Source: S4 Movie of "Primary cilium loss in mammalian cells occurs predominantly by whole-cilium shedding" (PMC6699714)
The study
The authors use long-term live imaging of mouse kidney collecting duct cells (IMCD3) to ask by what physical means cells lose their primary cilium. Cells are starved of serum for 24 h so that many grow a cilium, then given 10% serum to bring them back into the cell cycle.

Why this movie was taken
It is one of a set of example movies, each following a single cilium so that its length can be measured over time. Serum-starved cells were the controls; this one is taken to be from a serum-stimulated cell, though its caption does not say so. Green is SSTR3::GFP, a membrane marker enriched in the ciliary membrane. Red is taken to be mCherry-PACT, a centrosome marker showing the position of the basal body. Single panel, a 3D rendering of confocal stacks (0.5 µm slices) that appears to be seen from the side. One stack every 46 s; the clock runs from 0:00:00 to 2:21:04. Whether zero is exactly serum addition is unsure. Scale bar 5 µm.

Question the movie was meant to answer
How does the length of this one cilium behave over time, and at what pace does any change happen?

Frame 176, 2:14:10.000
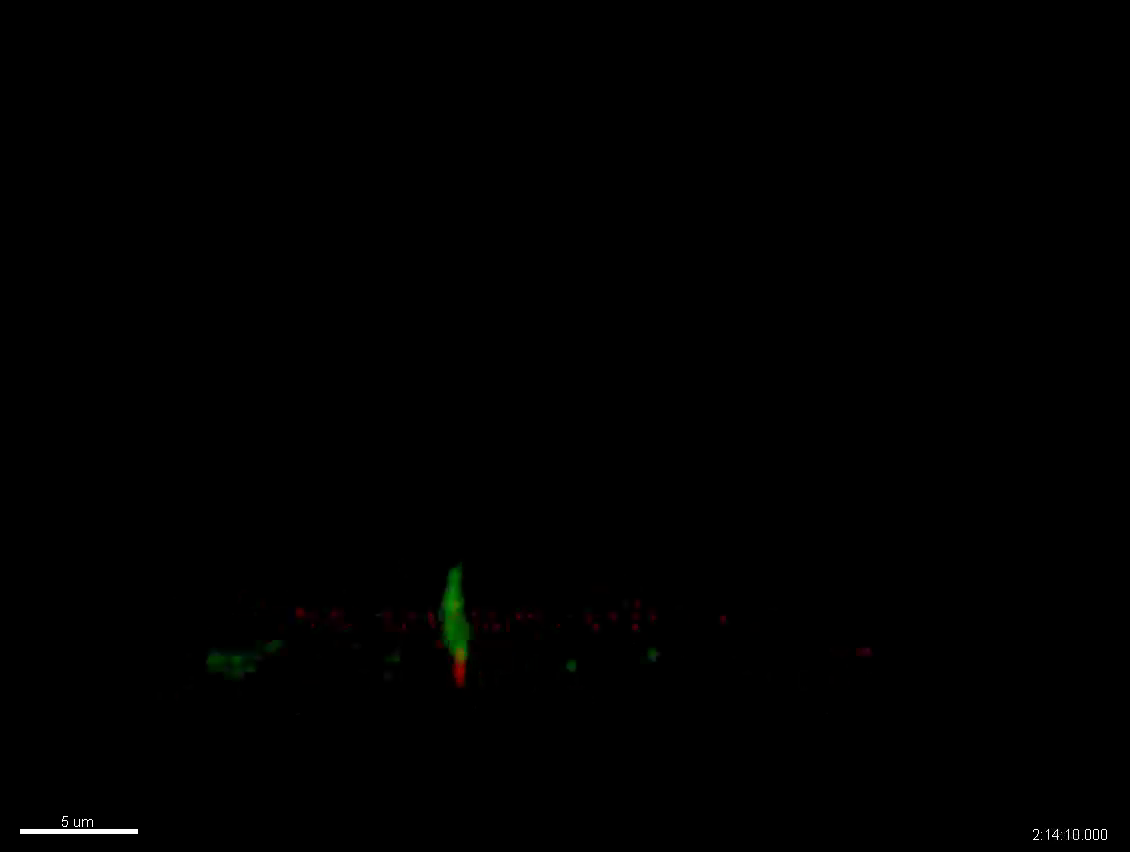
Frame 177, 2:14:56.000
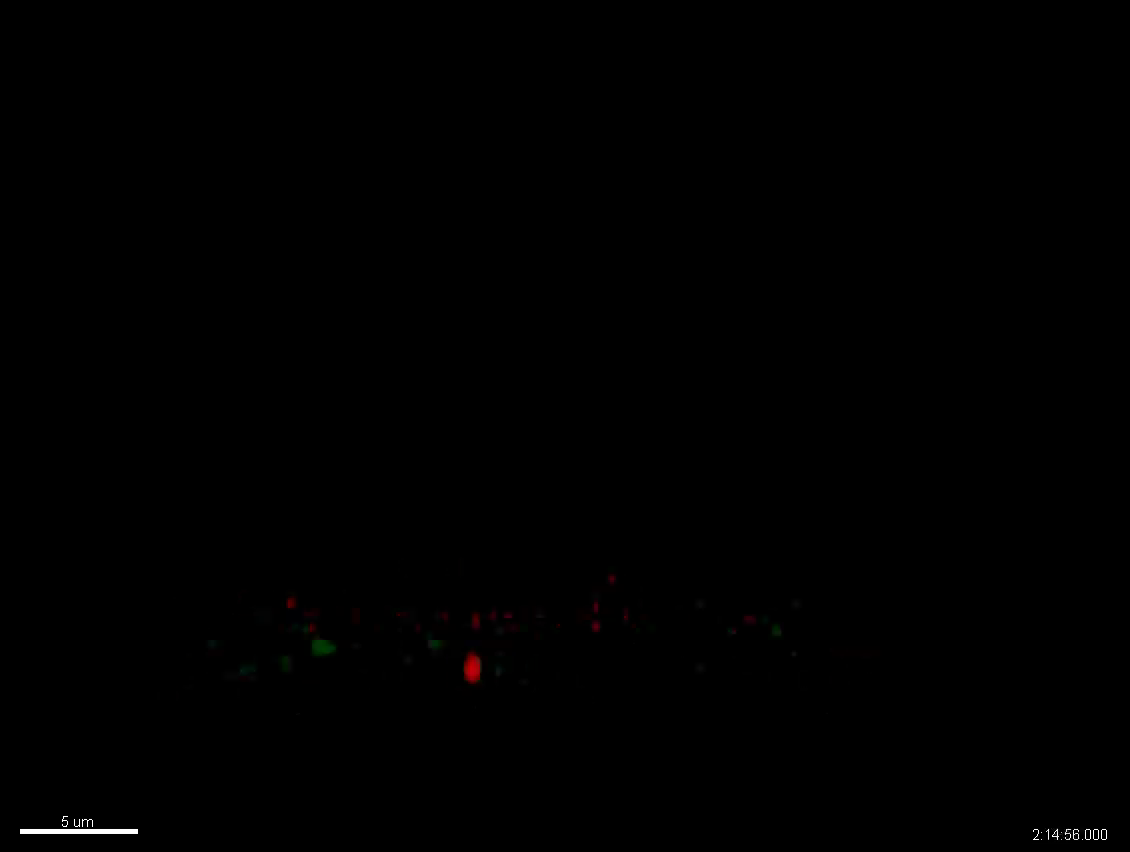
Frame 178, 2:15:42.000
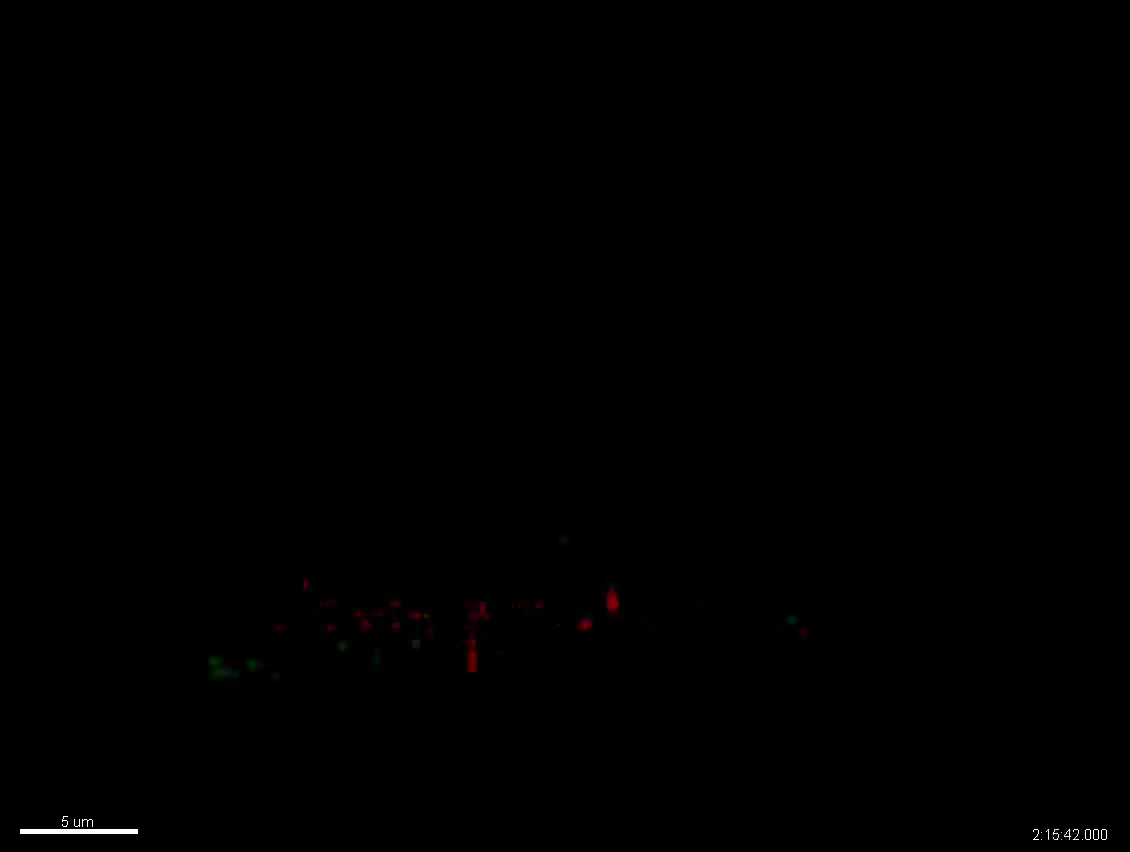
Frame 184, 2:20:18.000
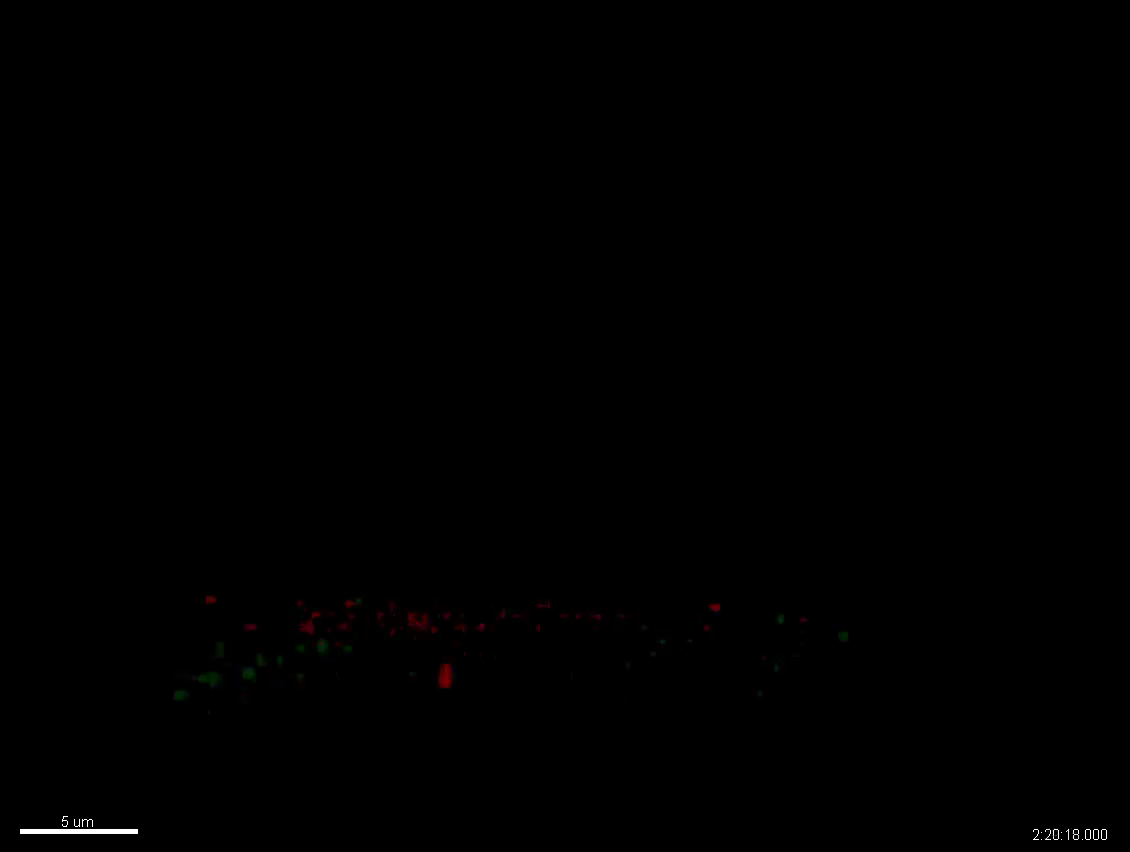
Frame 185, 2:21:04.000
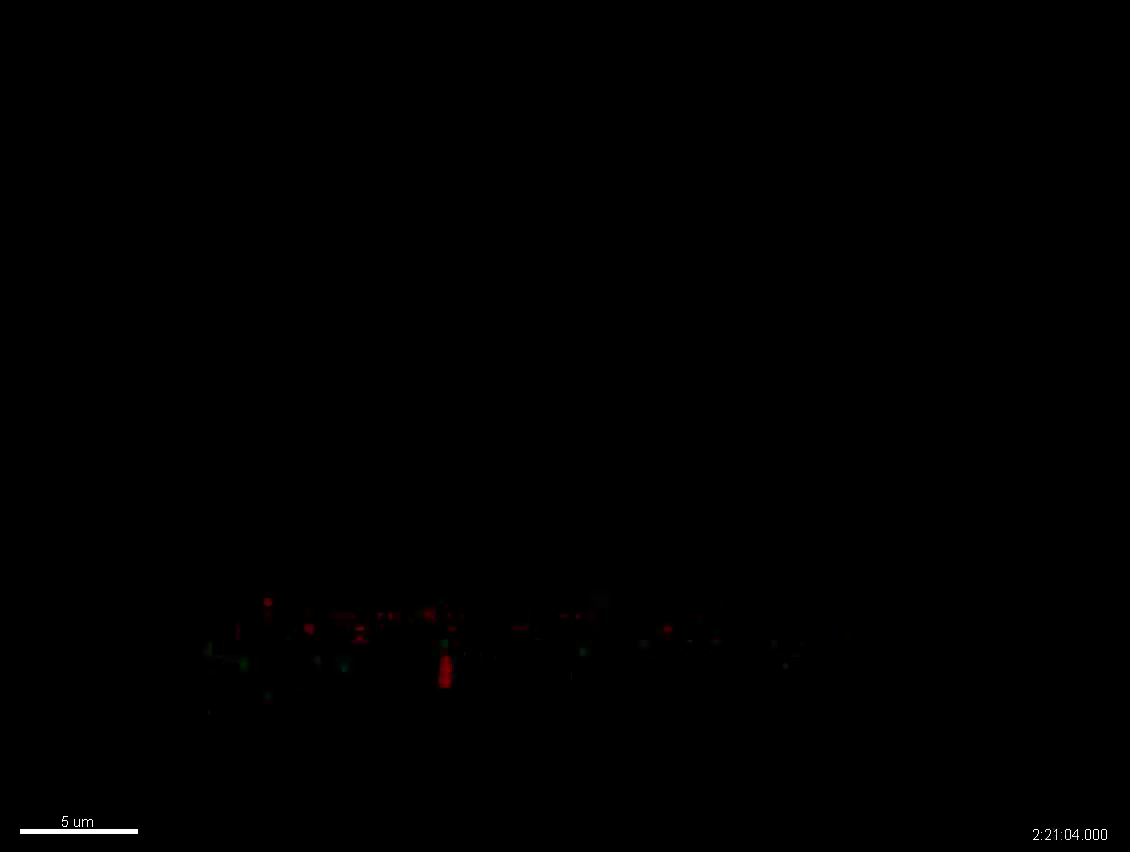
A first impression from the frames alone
A 4 µm cilium is lost within one 46 s interval, with no stub and no SSTR3 deposit at the base. Seen: a continuous SSTR3 shaft about 4 µm tall stands on PACT at frames 174-176. At 177 no shaft or stub remains, and none returns in nine stacks, while PACT stays within about 1 µm. Earlier dips always left a bright mass beside PACT. By then the base lay lower in the imaged volume, leaving more room above it, so a cilium cut off by the top of the volume is unlikely. Inference: release of the whole cilium near the base fits better than tip disassembly or absorption into the cell. This is probably the behaviour the study was looking for, so it is the main event here but perhaps not new. Where the cut lies and what triggers it are not shown.

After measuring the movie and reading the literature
Cilium membrane vanishes between two consecutive images
A slowly shortening kidney-cell cilium, still about 4 µm long, disappears between two images 46 seconds apart while its base stays; this single event is the one the paper made the movie to show.

What cannot be tested comes first. This rendered, cropped movie has no axoneme marker, so it shows loss of ciliary SSTR3 membrane signal. Whether the axoneme left too, where the cut lay and what triggered it are not shown.

What is seen is clear, in one cilium and one event. The cilium starts near 9 µm and shortens unevenly at about 0.034 µm/min, close to the authors' 0.029. At frames 174-176 a 4.2-4.4 µm green shaft stands on the red base. At frame 177, 46 s later, it is gone, and it stays gone in nine of nine stacks. Green within 1.5 µm of the base falls from about 51k to 5k, then to 1-3k, while total red is unchanged. A failed stack, or clipping by the top of the volume, does not explain this.

Some measurements qualify it. Frame 112 was also an abrupt dip, to 21% of the preceding median, and left a dim stub that recovered, so earlier dips did not always leave a bright mass. A distant green cluster rises at frames 182-183; it is late and was variable before the loss, but spreading of membrane below the display threshold is not excluded.

The other movies agree. Of four other cilia, two are lost abruptly: S3, with its base kept, and S5/S6, where detached pieces drift off. The drop test finds no such frame in all 478 of the starved control or 355 of the Gradual example, although the lowest ratios, 0.357 and 0.386, lie just above the cut of 0.35. The authors picked these examples, so the counts are not frequencies.

Release of the whole cilium near the base is the best explanation, at about 80%. The source supports it with a cilium filmed leaving, tubulin in shed fragments and whole cilia recovered from medium. I lowered it from 90% because the paper's Fig 1E-F shows axonemes lacking SSTR3 after serum, and the authors say they could not observe the axoneme live. Loss of membrane alone therefore remains a real rival, at about 12%.

None of it is new. The S4 caption names the event, Fig 2A.4 shows and plots it, and deciliation is the paper's main conclusion. The nearest other paper opened, PMC6251972, reports mostly tip scission in another cell line. Only an unplotted compact posture before the final upright phase is left, in one cell, and it is probably ordinary fluctuation.

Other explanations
1) SSTR3 or membrane lost while the axoneme remains or is drawn into the cell (about 0.12). For: axonemes lacking SSTR3 form very roughly 15-30% of detectable cilia 1-6 h after serum, read off Fig 1F, and the authors suggest a retracted axoneme for these. Against: tubulin and acetylated tubulin in shed material. Starved cells also show such axonemes in Fig 1F, at about 15-20%, so they need not follow an abrupt loss. Untestable here. 2) Rapid absorption of the membrane into the cell (about 0.05). For: late far-left green rise. Against: more than 6 µm away, 4-5 min late, variable before the loss; no near-base rise at frame 177. Thin spreading below the display threshold is not excluded. 3) Tilted or outside the volume (about 0.02). Against: tilted frames keep a compact mass; nine empty stacks; room above. 4) Bad stack, focus or bleaching (<0.01). Against: red unchanged, single step.

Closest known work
PMC6699714 (source, opened): same movie, same event, same interpretation; nothing is left as new about the loss. PMC6251972 (passages opened): live Arl13b imaging in NIH 3T3, mostly tip scission (10 of 12 excisions in controls), and rapid loss before mitosis in organoids at one stack per 20 min; differs in cell type, marker, cut site and time resolution. PMC7368097 (passages opened): cites the source for instant severing or shedding; scores cultures by presence or absence of cilia. PMC11724091 (title and abstract only): actin-dependent ciliary ectocytosis and shortening in BBSome-deficient cells.

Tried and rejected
Bad stack or focus loss (red constant). Clipping by the volume top (earlier tips far higher). Transfer to nearby membrane (no near-base rise at frame 177; the left cluster is distant, late and already variable). Detached rod (none found above the base). Near-PACT dips at frames 47 and 50 traced to mis-assignment. A check gave no output and was redone; a check showed the middle, not the end, of S2, so a check viewed the end; the sampled control in a check was extended to all frames in a check. Could not be run: raw-slice integration, axoneme or transition-zone marker, uncropped field.

